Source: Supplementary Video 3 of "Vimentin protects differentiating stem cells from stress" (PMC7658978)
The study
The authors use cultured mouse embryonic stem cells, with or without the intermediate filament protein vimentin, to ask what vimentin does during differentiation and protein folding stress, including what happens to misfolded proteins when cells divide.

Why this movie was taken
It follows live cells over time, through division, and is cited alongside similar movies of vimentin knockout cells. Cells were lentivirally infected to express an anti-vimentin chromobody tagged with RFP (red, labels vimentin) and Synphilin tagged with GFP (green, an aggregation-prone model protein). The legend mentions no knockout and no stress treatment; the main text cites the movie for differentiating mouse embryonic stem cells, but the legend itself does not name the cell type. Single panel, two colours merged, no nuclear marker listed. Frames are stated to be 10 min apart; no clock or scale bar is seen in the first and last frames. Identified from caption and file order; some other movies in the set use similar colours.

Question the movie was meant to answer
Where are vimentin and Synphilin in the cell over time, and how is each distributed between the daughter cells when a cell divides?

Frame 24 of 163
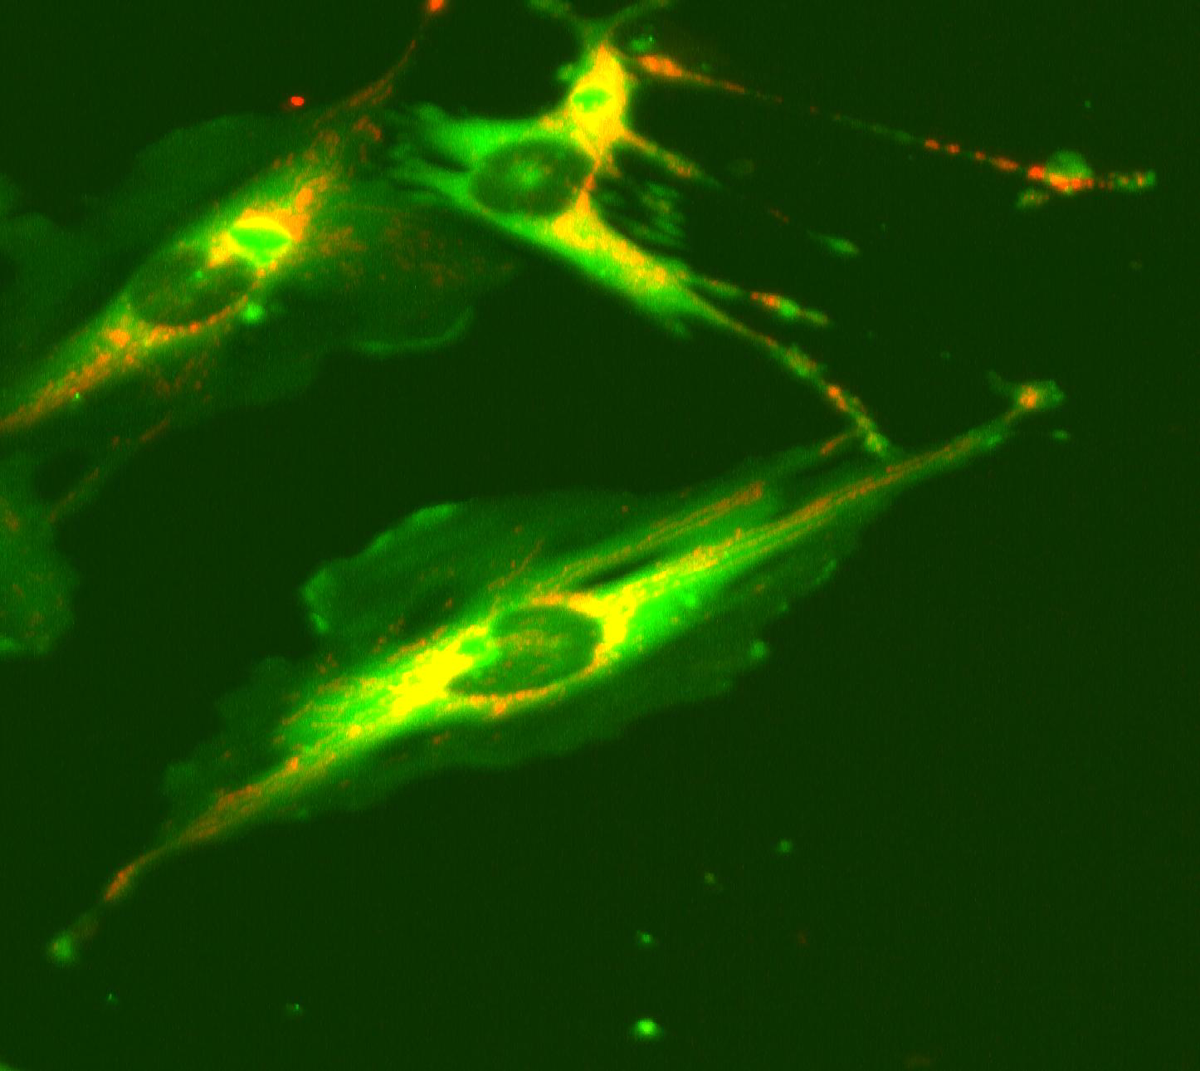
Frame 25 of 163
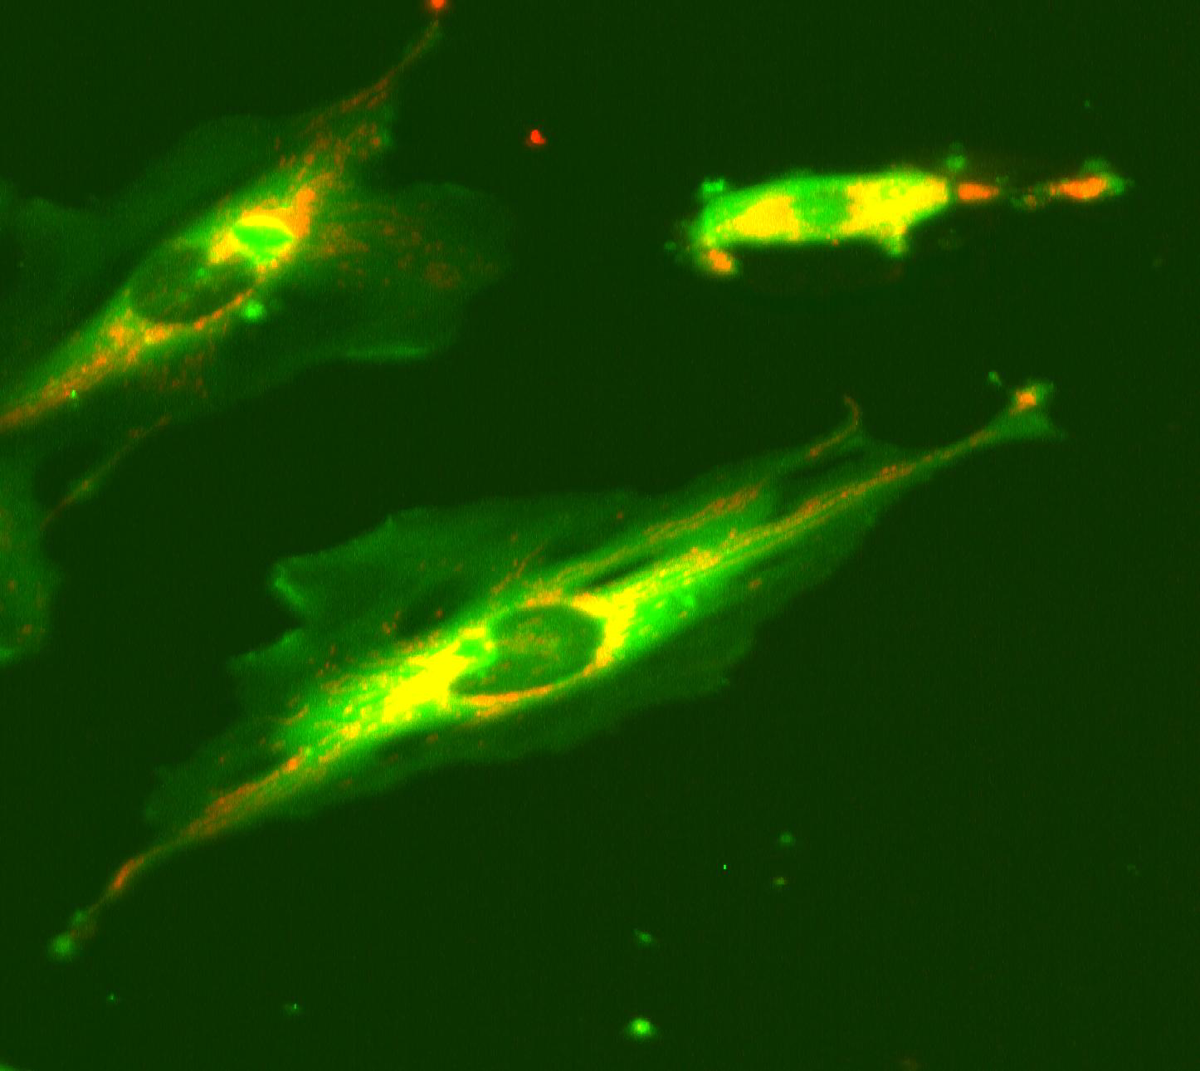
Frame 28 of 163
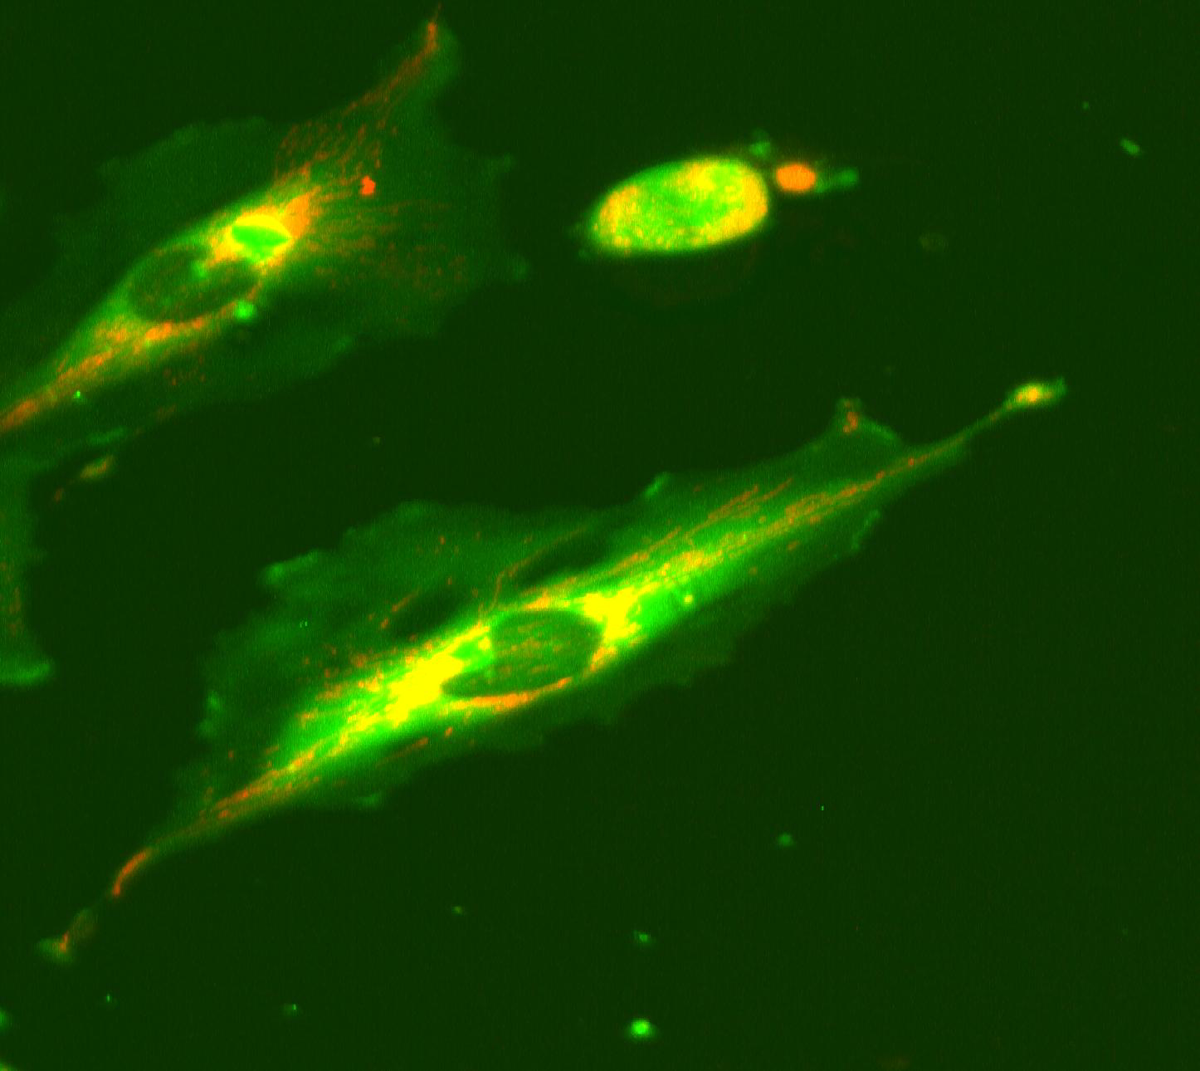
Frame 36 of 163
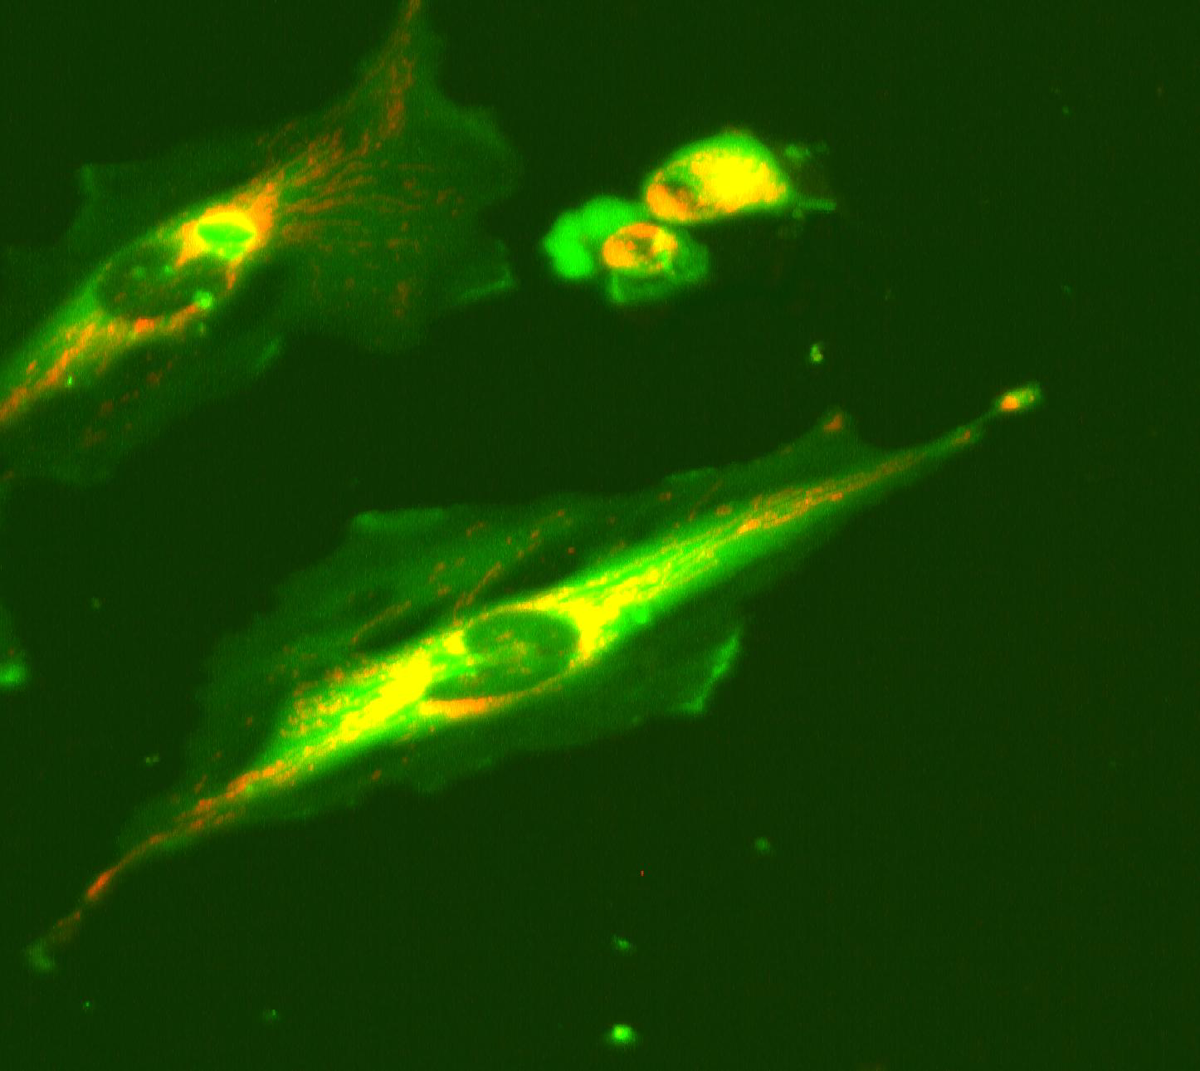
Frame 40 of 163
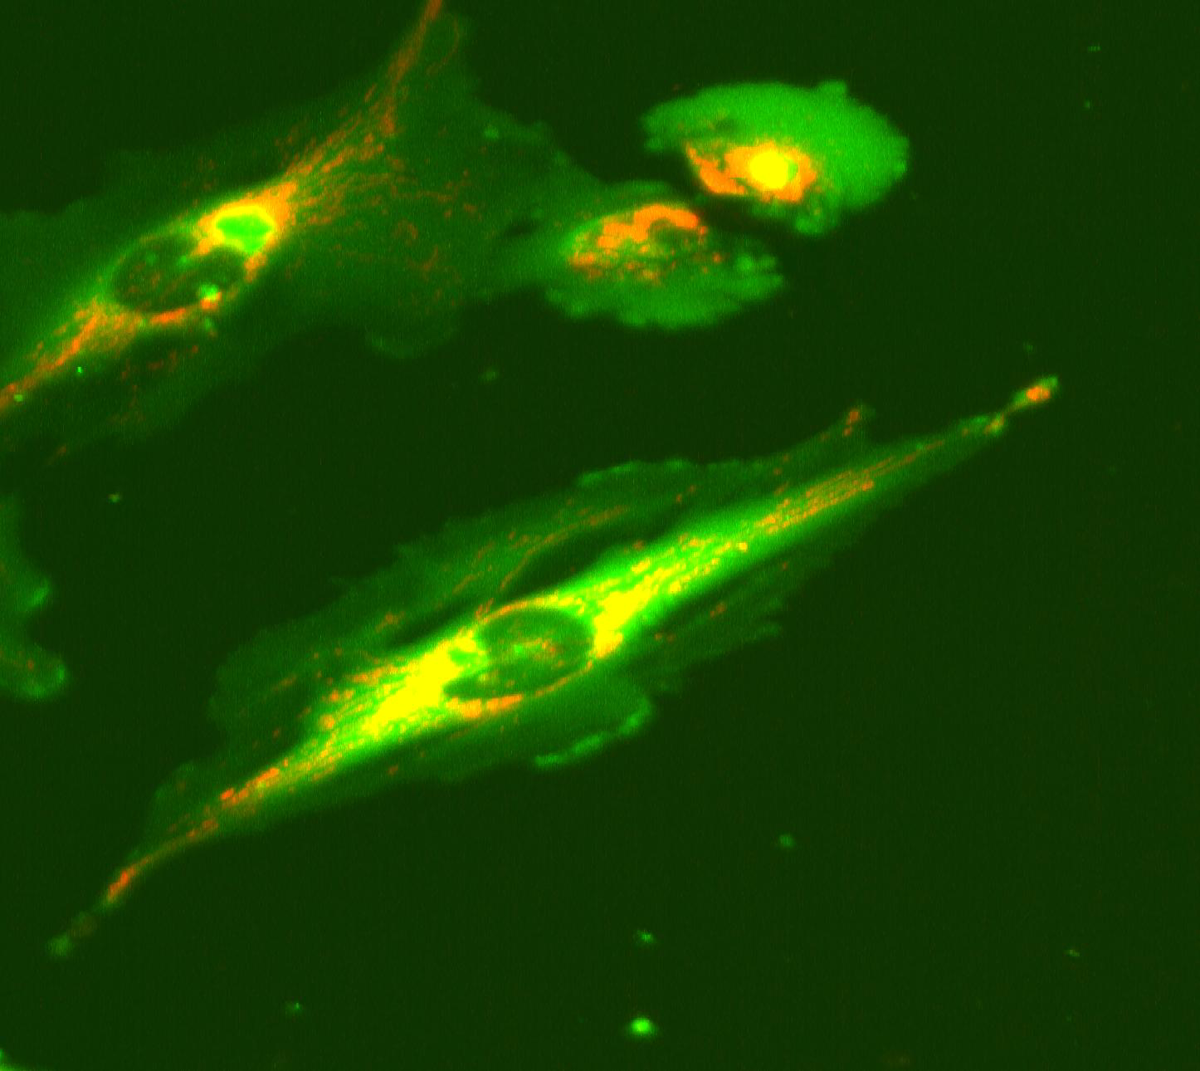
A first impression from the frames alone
A daughter re-contacts the neighbour at the site its mother let go of. Seen: the parent's last lower strand ends on the lower cell in frame 24. When it releases, the lower cell keeps a small hooked process with a vimentin-rich tip there through about frame 66. The smaller daughter's arm then extends to nearly the same spot (frames 66-80) and stays anchored in that region for hours. The earlier notes describe the hook and the arm but do not connect them. Inference: leftover membrane, matrix or adhesion protein, or a persistent neighbour protrusion, could act as a spatial memory of a cell contact across mitosis. Simple geometry (the nearest point) could also explain it.

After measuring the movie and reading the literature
Daughter cell reaches back to mother's old contact
In one division, a neighbour kept a small hook where the mother cell had let go, and about 7.5 hours later one daughter touched the neighbour there again (one of the mother's two old contacts), but simple nearness predicts the same spot, so no memory of the contact is shown.

What cannot be claimed comes first. This is one division and one neighbour. The tests of a contact memory that could be run went against it or found nothing: nearness alone predicts the landing site, the mother's second contact was not refound by frame 107, and no leftover material was detected along the path. A test across many divisions, or with adhesion labels, could not be run.

What is seen is real. Before dividing, the upper cell was tied to its lower neighbour by a strand on the neighbour's upper edge and by another at the neighbour's right-hand tip. The last strand left between frames 24 and 25. In its place the neighbour showed a curved process with a vimentin-positive tip, about 50 px above the edge. It was probably pulled out by the departing strand, but that is inferred.

After drift correction, the hook's tip stayed within about 23 px sideways through frame 69, roughly seven hours, apart from frame 56 when the bump was flat; its height rose and fell. The smaller daughter put out an arm around frame 48. The gap fell unevenly from 37 px at frame 50 to 13 px at frame 69, and the cells joined at frame 70, 20-45 px from the mother's attachment. Contact then broadened and lasted to the end.

The arm also lay largely in the track of the mother's last strand: 75% of its pixels in the gap at frame 50, against about 34% for shifted tracks. Using frame 24 alone the match is weaker, and up to 17% of shifts do as well. In movie 10, EB3-GFP shows leftovers of the mother on the substrate, and a daughter visibly extends over them, though the pixel test there is weak. A neighbour contact in that movie may be similar, but a thin fibre seems to persist, so it does not count as a repeat.

Daughters re-spreading along retraction fibres into the mother's footprint is established (PMC7614879). The source paper uses the movie for aggregate inheritance and does not report this event in the text, legends or figures examined. I read it as ordinary footprint re-occupation, or simple nearness, between two nearly stationary cells. What is left as new is a single detail: a long-lived hook on the neighbour was the point of re-contact. The decisive test is many divisions with membrane and cadherin labels, choosing cases where the old contact and the nearest point differ.

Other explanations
1. Nearest-point geometry alone (about 50% sufficient by itself; overlaps the best explanation). For: with the hook erased, the nearest point on the neighbour's edge falls at x 836-863 from the leading edge or arm tip in frames 47-66, the same place as the old contact. With the hook present, the nearest point is on or within about 20 px of it from frame 47. Against: does not require the arm to lie in the strand's path, although a straight arm between the same two cells would tend to.
2. Contact-specific memory on the neighbour (about 8%). For: hook and fleck persist about 7 h and the arm meets them. Against: 1 of 2 old contacts not refound by frame 107; no residue; geometry predicts the same site; no adhesion label.
3. Chance protrusion, or the neighbour's own persistent corner met at random (about 19%). For: one event; some shifted tracks fit as well. Against: the path overlap is better than most shifts.
4. Imaging artefact (under 3%). Drift corrected, structures well above background, hook in both channels. Whether contact is true adhesion or overlap at different heights cannot be told.

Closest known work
Nearest, opened at passages: PMC7614879 (Ganguli 2023). Retraction fibres give mitotic cells a memory of interphase shape, and daughters re-spread along them into the mother's footprint (Jaccard index). Same: the daughter re-occupies the mother's path. Different: MCF10A cells and a substrate footprint; the passages read do not treat return to a site on a neighbour. Left as new: one instance of a neighbour's persistent hook being the point of re-contact, cause untested.
Abstracts only: PMC10104879, mitotic cells strengthen adhesion to adjacent cells; here contact is visibly lost. PMC7521479, adhesions and retraction fibres as cues for spindle orientation. PMC5290330, neuroepithelial cells retract the basal process and daughters regrow one. PMC5702049, basal tethering of daughters in organoids.

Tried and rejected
Visible residue: the first averaged profile gave about +0.7 (median) to +1.3 (mean) grey levels on the track, but it included rows near the hook and drifting frames; the per-frame test found nothing consistent, so it is dropped. First movie 10 overlap test: 0.07-0.09 on residue against null 0.24-0.27, judged invalid because shifting the mask brought the bright cell body into the null and the 60-to-72 registration failed; the repeat with a restricted mask is only suggestive. Automatic hook rows before frame 25 and after 70 pick up the upper cell; nearest-gap values in frames 20-24 and 38-46 have wrong or empty masks. Frame 31 registration is poor.

